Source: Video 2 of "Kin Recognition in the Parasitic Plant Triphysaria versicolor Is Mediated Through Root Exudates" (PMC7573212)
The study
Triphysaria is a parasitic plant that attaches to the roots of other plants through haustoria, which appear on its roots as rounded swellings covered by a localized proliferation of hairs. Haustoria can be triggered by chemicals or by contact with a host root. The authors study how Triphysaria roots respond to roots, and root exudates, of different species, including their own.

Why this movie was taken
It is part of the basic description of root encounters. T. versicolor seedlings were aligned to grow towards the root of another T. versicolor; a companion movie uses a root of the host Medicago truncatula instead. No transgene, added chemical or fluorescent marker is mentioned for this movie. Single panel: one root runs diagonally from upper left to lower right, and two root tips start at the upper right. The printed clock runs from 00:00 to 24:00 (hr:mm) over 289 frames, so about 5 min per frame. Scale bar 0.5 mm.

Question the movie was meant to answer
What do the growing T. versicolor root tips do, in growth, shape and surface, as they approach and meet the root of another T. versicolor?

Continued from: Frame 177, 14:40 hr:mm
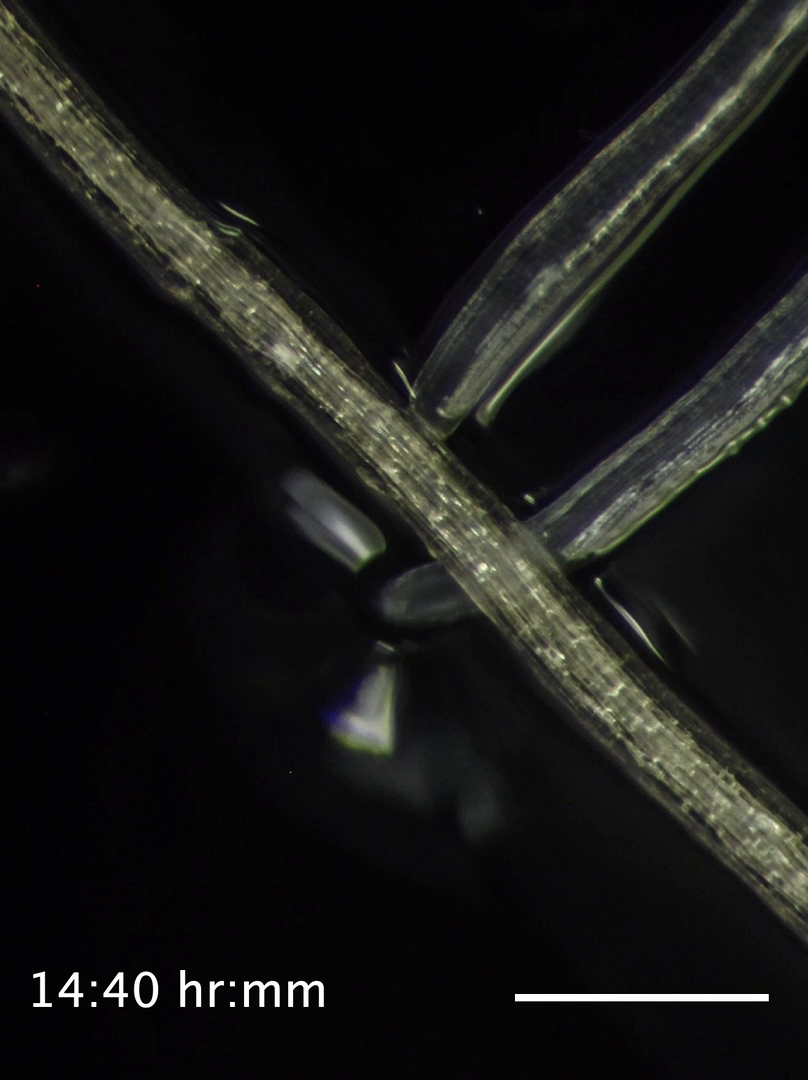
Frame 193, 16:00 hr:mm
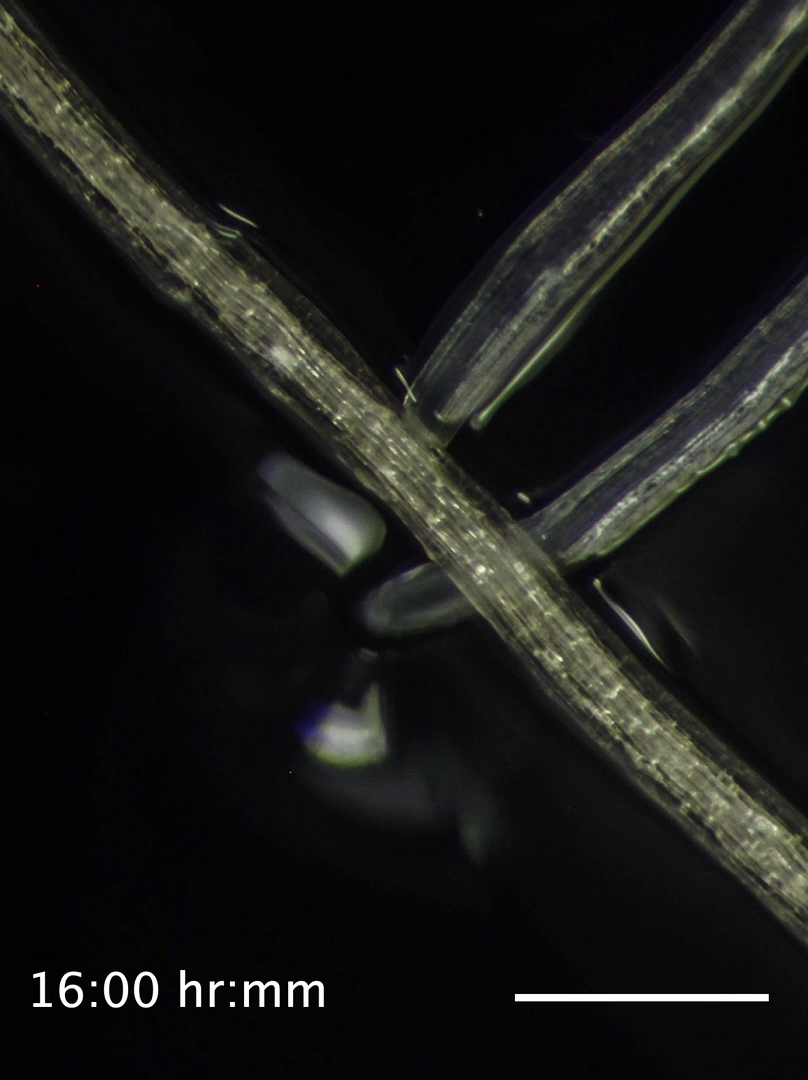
The root that passed beneath its conspecific keeps elongating at an almost constant pace. Its apex gains about 30-35 µm in 80 min, roughly 25 µm/h, so the modest recovery in speed has largely lasted. Its narrow, rounded outline and faint lengthwise cell files persist, which fits mainly axial cell expansion behind the meristem. The refractive facets beside it broaden and change shape gradually as it advances, as liquid or gel would when displaced.

The free root is probably following it under the target. Its rounded end fades beneath the target's translucent margin, whose cells stay crisp above it, so the visible end gains little. Surface features on its shaft nevertheless keep sliding toward the crossing at roughly 20-30 µm/h, which an arrested root would not show. Slight bowing of the shaft may reflect some resistance at the crossing, but elongation evidently continues.

Neither visible tip shows a localized swelling or hair tuft, and the single hair far back on the free root has lengthened without others joining it. For the first root, a delayed haustorial response at the exposed apex becomes less likely, but the covered segments remain untested.

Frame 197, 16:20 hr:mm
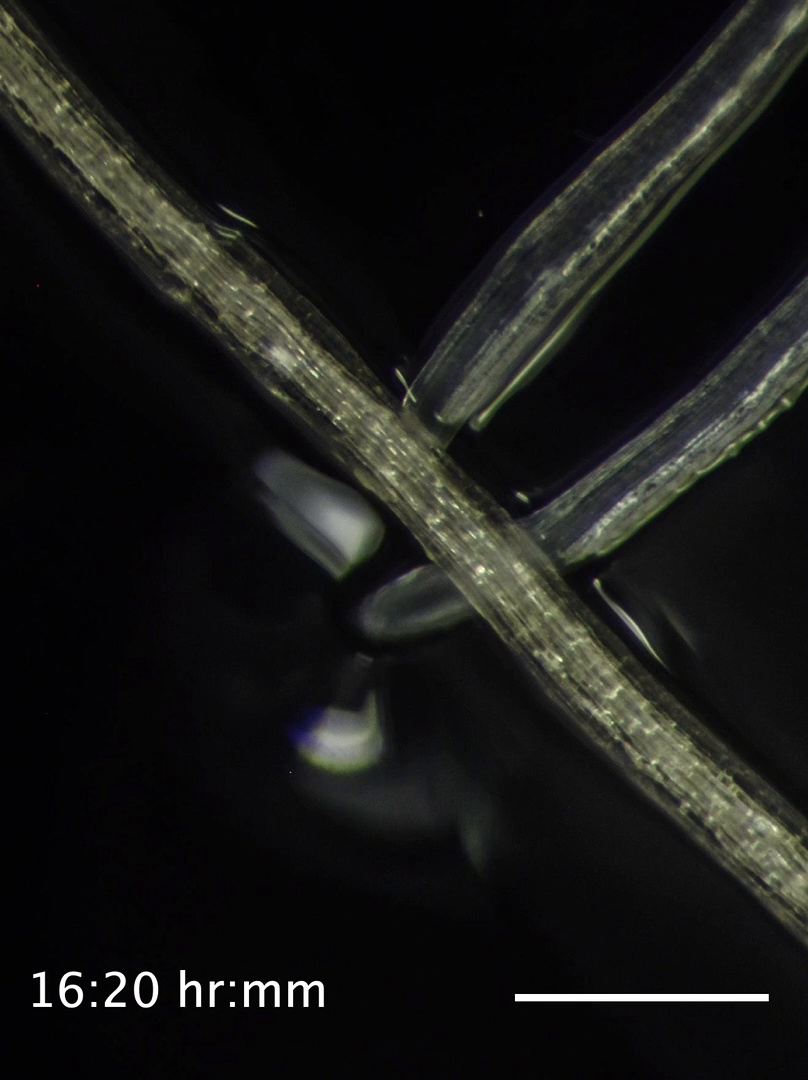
The root that passed beneath its conspecific is still elongating at its earlier pace. Its apex moves roughly 10 µm farther from the target's margin in 20 minutes, about 30 µm/h, though a step this small carries a large error. The exposed part keeps its width and rounded taper, so newly expanding cells are probably still lengthening along the root axis rather than swelling radially. The nearest refractive facets shift outward by a similar few micrometres while the target's cells stay put, again fitting liquid or gel displaced by a growing tip.

The free root's end now lies under the target's margin, so its visible outline can no longer report growth. At 15-30 µm/h its shaft would slide only 5-10 µm toward the crossing in this interval, and no added bowing appears that would suggest pushing against a firm block. Slipping underneath therefore remains likelier than arrest. Neither visible apex has gained hairs, and the target shows no local response at either crossing point.

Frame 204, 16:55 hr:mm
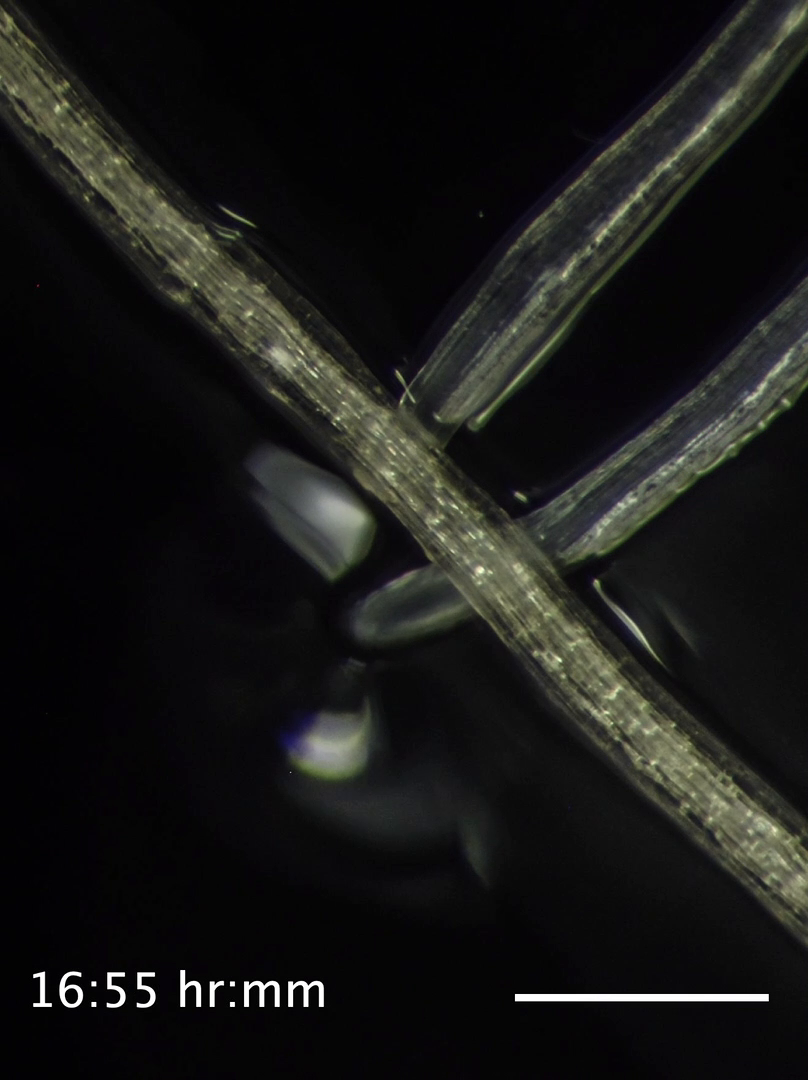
The root that passed beneath its conspecific keeps elongating at an unchanged pace. Its apex gains about 15-20 µm in 35 minutes, close to 30 µm/h, in small steps without a pause. The exposed part lengthens but does not widen, and its end stays narrow and rounded, so turgor is probably still driving expansion mainly along the root axis. The refractive facets on either side shift outward by a similar distance while the target's cells stay put, as expected if the tip is pushing liquid or gel ahead of it.

The free root's visible edge at the margin stays put, but its shaft does not. Features just outside the crossing slide toward the target at about 15 µm/h, roughly 14 µm since 16:00, so cells of this root are still elongating and feeding the part beneath the target. The hidden apex, with more elongating cells behind it, probably moves faster than this shaft. No swelling or hair tuft on the visible part would make this an early haustorial response.

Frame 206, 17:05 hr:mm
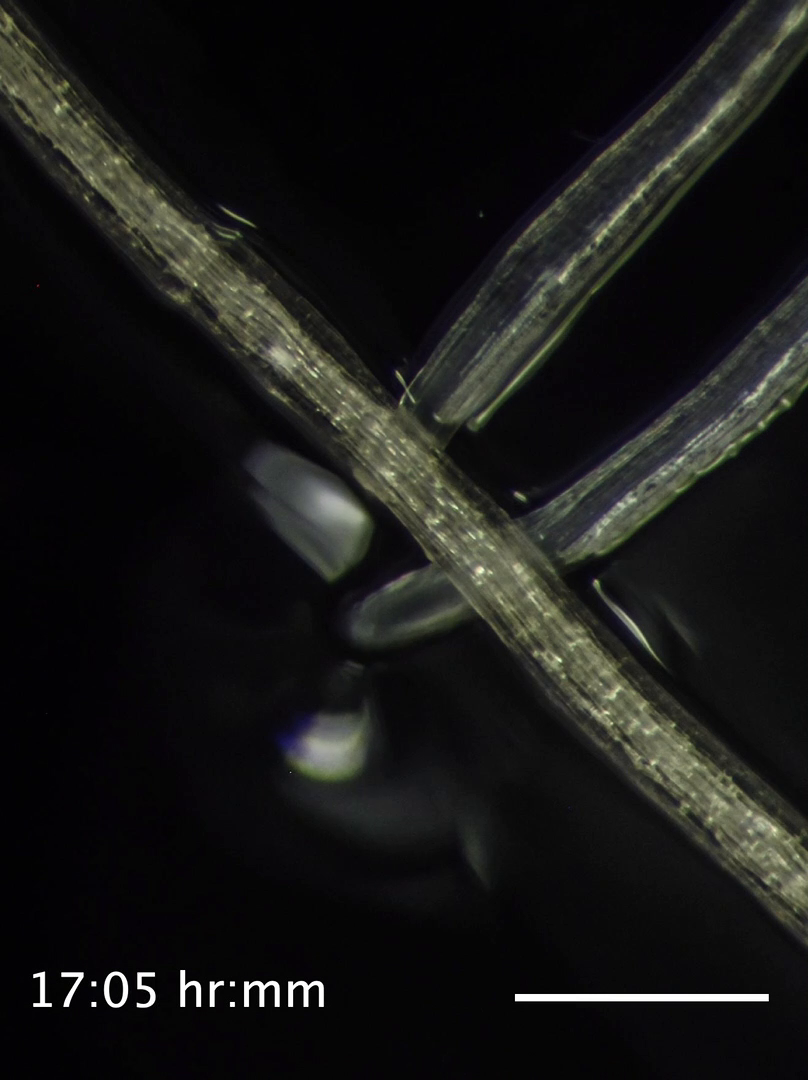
Neither root visibly changed its growth program in these 10 minutes. The root that passed beneath its conspecific is probably still elongating: its apex lies at most 5-10 µm farther out, and the edge of the nearest refractive facet has receded ahead of it by a similar amount while the target's cells stay put. That roughly matches the 5 µm expected at 30 µm/h but is too near the measurement limit to reveal a change in speed. Its narrow outline gives no sign that cortical cells have switched to radial expansion.

The free root's visible edge is unchanged, now about 65 minutes after 16:00, and its shaft does not bow further. Over that hour its shaft features have still slid some 15 µm toward the crossing. Continued elongation against a firm block should buckle the root, so growth hidden beneath the target fits best. No hairs or swelling mark the visible part of either tip.

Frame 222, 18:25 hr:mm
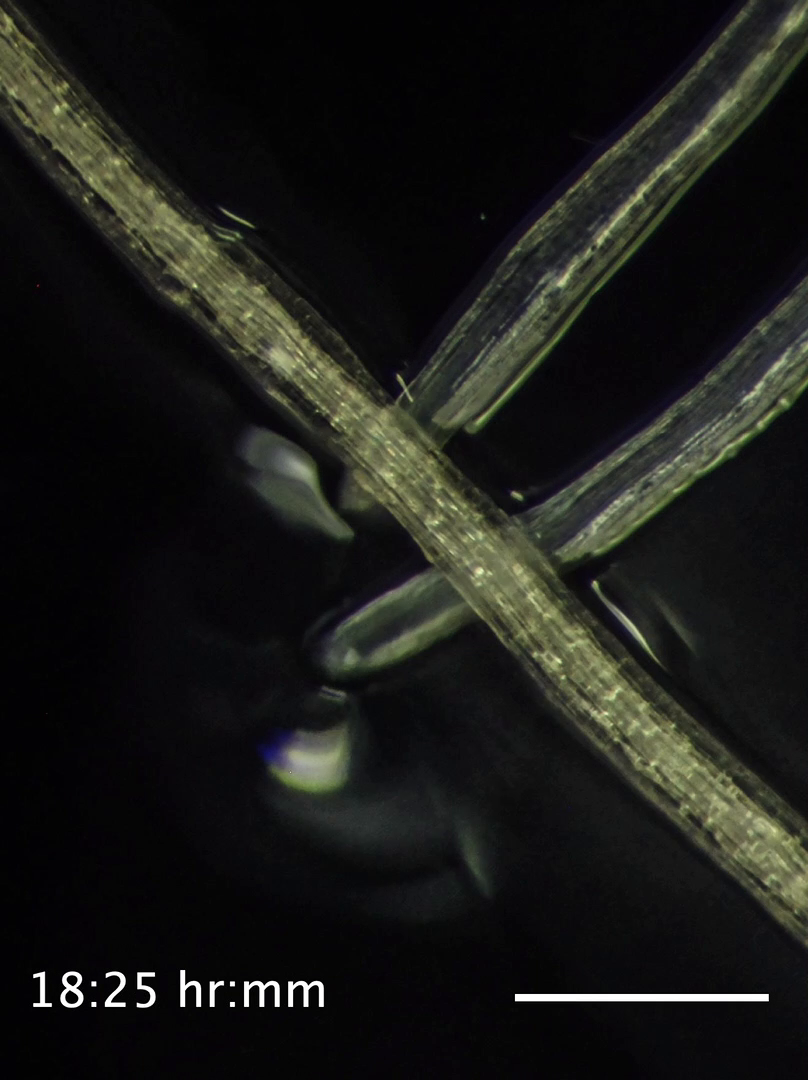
The free root has probably also passed beneath its conspecific. From about 17:30-17:45 a pale, slightly blurred bulge appears and enlarges at the far margin of the target, in line with this root's shaft, while the adjacent refractive facet narrows and draws away, as displaced liquid or gel would. On the near side, shaft tissue keeps sliding under the target at about 20 µm/h. A local response of the target is possible but less likely, given how the first root emerged. Crossing 0.15-0.18 mm in three to four hours implies roughly 40-50 µm/h for the hidden apex, faster than its visible approach.

The first root's exposed apex gains about 60-75 µm in 80 min, or 45-55 µm/h, close to its approach speed. It also curves slightly away from its earlier line, and its cell files look crisper, so part of the apparent gain could come from turning into the image plane. Its shaft stays slender, without hairs or swelling. Both roots thus appear to treat kin tissue as an obstacle to grow under, although the covered segments remain unseen.

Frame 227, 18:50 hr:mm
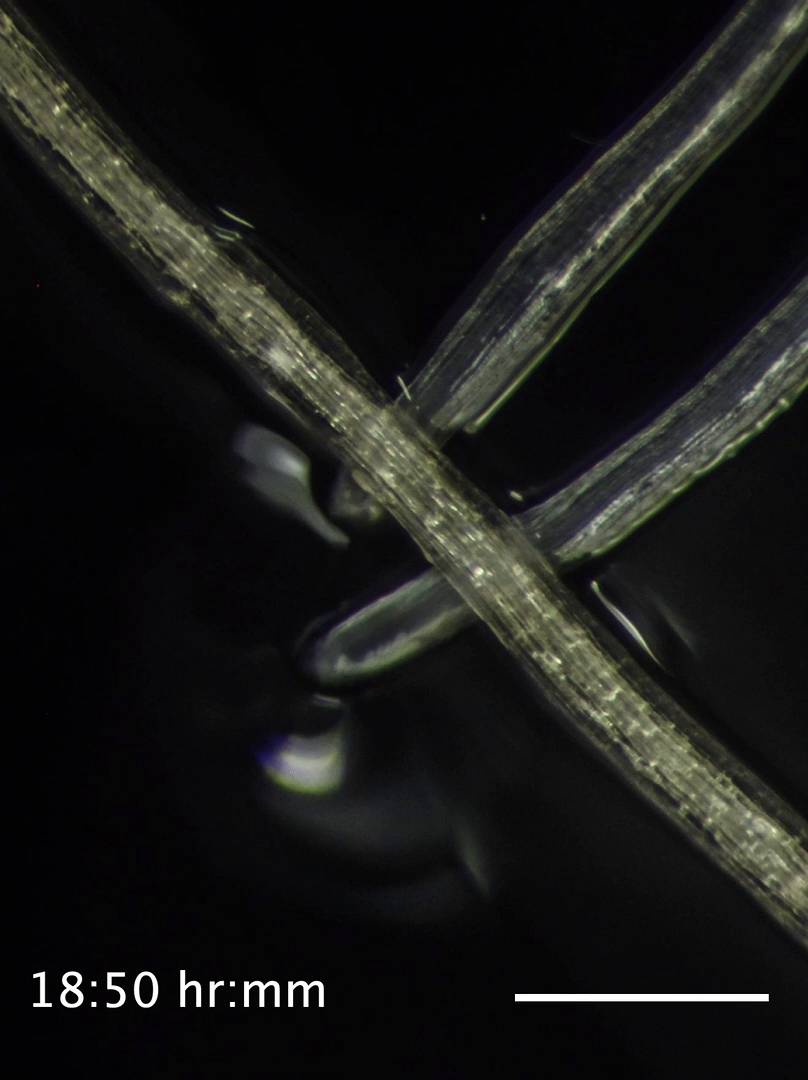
The free root is now more convincingly emerging from beneath its conspecific. The pale bulge at the target's far margin, in line with its shaft, extends about 15-25 µm in 25 minutes, and its outline and granular texture sharpen, as expected of cellular tissue rather than a liquid film. The neighbouring facet thins and becomes more concave as the bulge approaches, again fitting displaced liquid or gel. The visible end looks blunt, but too little is exposed to distinguish a normal root cap from radial swelling, and a local outgrowth of the target is not fully excluded.

The first root's apex gains roughly 20-25 µm, about 50-60 µm/h, so its recovery to near approach speed continues. Its exposed shaft stays slender without a hair tuft, suggesting that cells behind the apex still expand mainly lengthwise. Passing under a conspecific has therefore not lastingly slowed this root.

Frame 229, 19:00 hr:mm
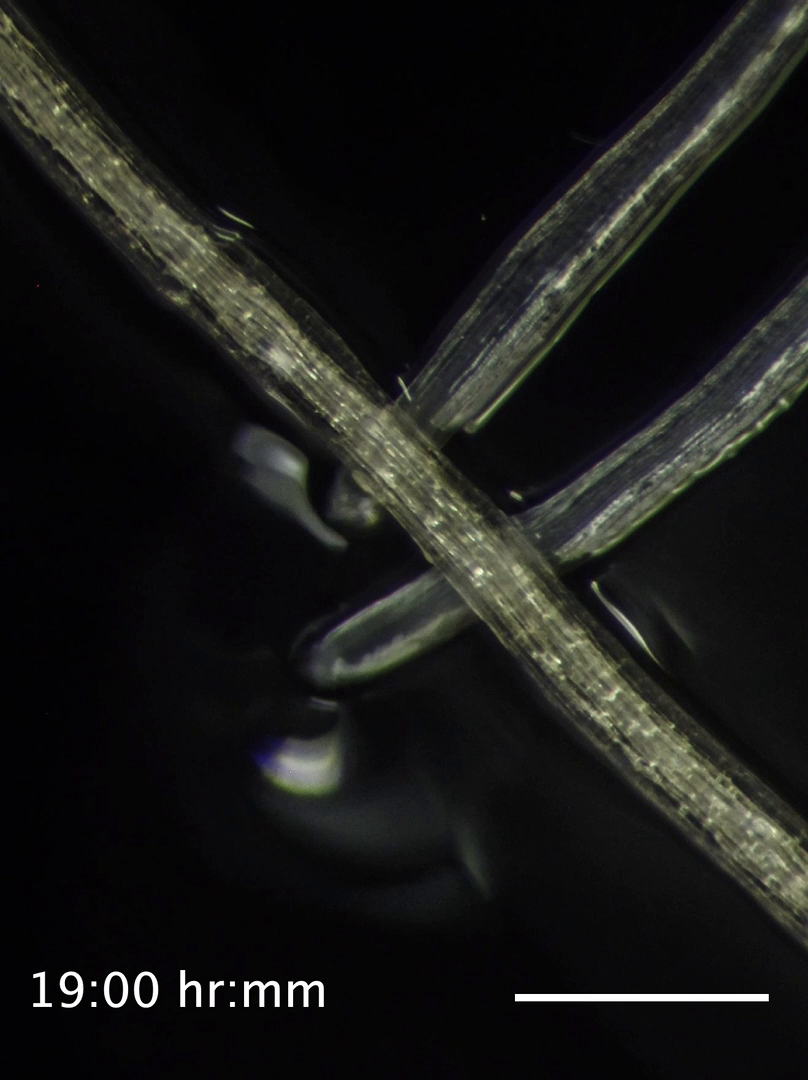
Both roots probably continue elongating after passing beneath their conspecific, with no visible change in growth program. The first root's apex gains about 10 µm in 10 minutes, in line with its recent 50-60 µm/h but too small a step to show a change in speed. Its width and rounded taper persist, so cells behind the meristem are probably still expanding mainly lengthwise. A translucent, faintly outlined zone stays ahead of the brighter tissue as the tip advances; it is probably root cap with mucilage, although a liquid film bending light at the apex could look similar.

The second root's emerging end moves only a few micrometres outward, close to the measurement limit, and keeps its granular texture beside the nearly unchanged liquid or gel facet. Too little is exposed to judge its growth rate or radial swelling. No hair tuft appears on either exposed end, but 10 minutes adds little to the case against a haustorial response.

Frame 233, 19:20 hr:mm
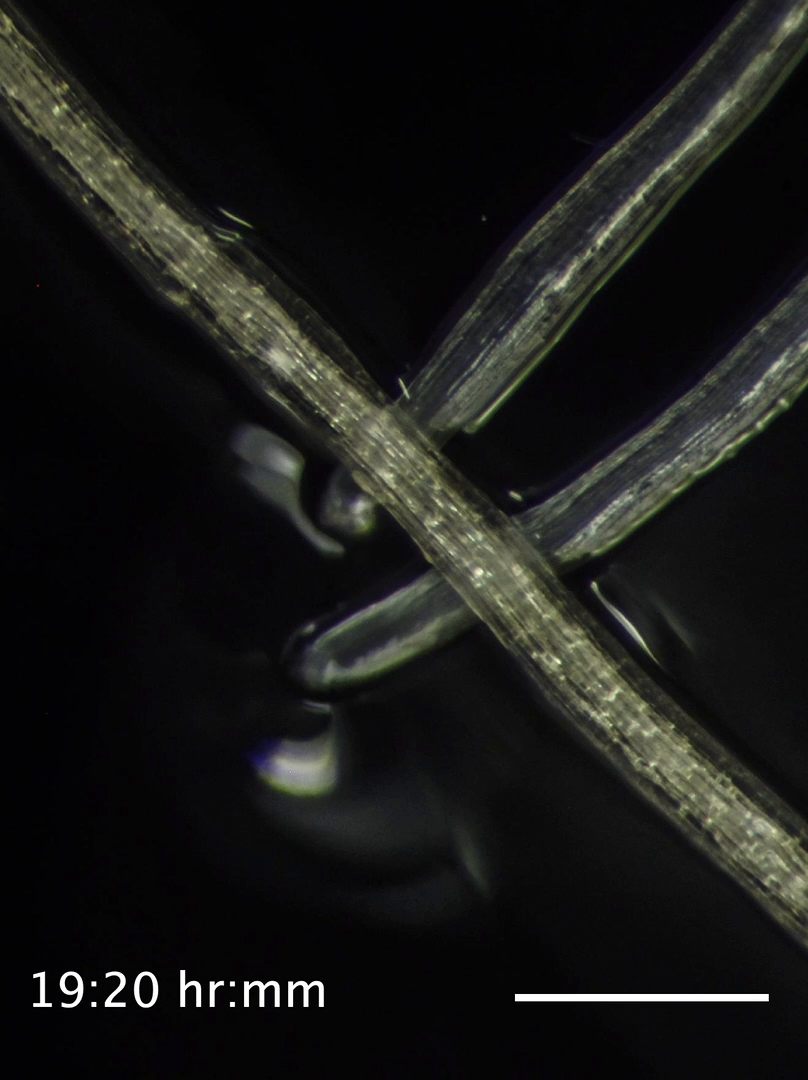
Both roots are elongating steadily on the far side of their conspecific, and the second is now easier to recognise as a root tip. Its exposed end extends roughly 15-20 µm in 20 minutes, about 50-60 µm/h, matching the pace inferred for its hidden crossing. Its rounded outline clears the target's margin, while the target's own cell files stay put, which further weakens the idea of a local outgrowth. The end is roughly as wide as the first root's exposed shaft, about 0.1 mm, so its blunt look is probably a normal cap and meristem rather than radial swelling, although only a short length is visible.

The first root's apex gains about 20 µm, near 60 µm/h, without widening. A small bright point gradually appears on the flank of its translucent apical zone. This could be cap cells, mucilage or bent light, but it is not a hair tuft. Neither exposed tip shows the swelling and hair growth of a haustorium.

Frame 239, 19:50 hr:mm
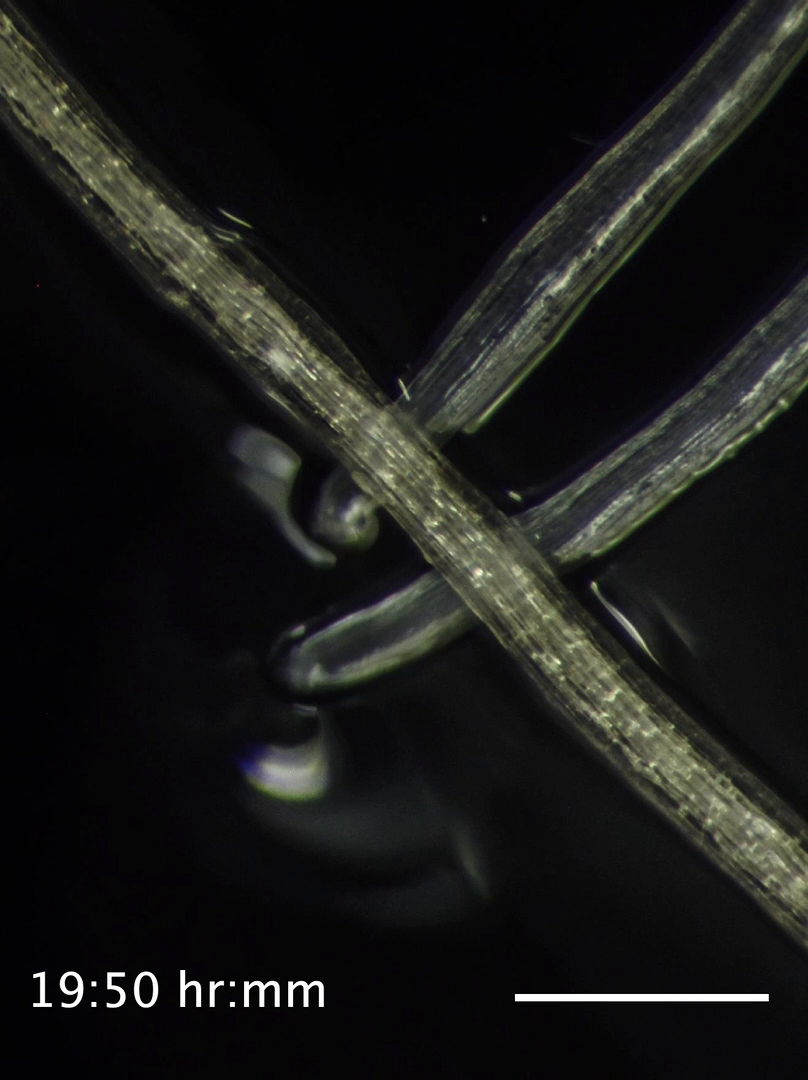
Both roots keep elongating beyond their conspecific, with no sign of a switch to haustorium formation. The first root's apex gains about 25-30 µm in 30 minutes, again 50-60 µm/h, and its shaft stays slender, so cells behind the meristem are still lengthening mainly along the axis. The bright point on its apical flank travels with the tip, which favours cap cells or attached mucilage, though light bent at the moving apex could behave similarly.

The second root's end extends by only about 15-25 µm, or 30-50 µm/h, perhaps slightly slower than before. Its outline becomes rounder, and a dark spot with a bright rim gradually appears near its end. The apex may be tilting out of the image plane, so that its cap is seen obliquely, or liquid may be refracting light over it. Slight radial expansion cannot be excluded, but no hair tuft accompanies it. The facet beside it draws away, consistent with continued displacement of liquid or gel.

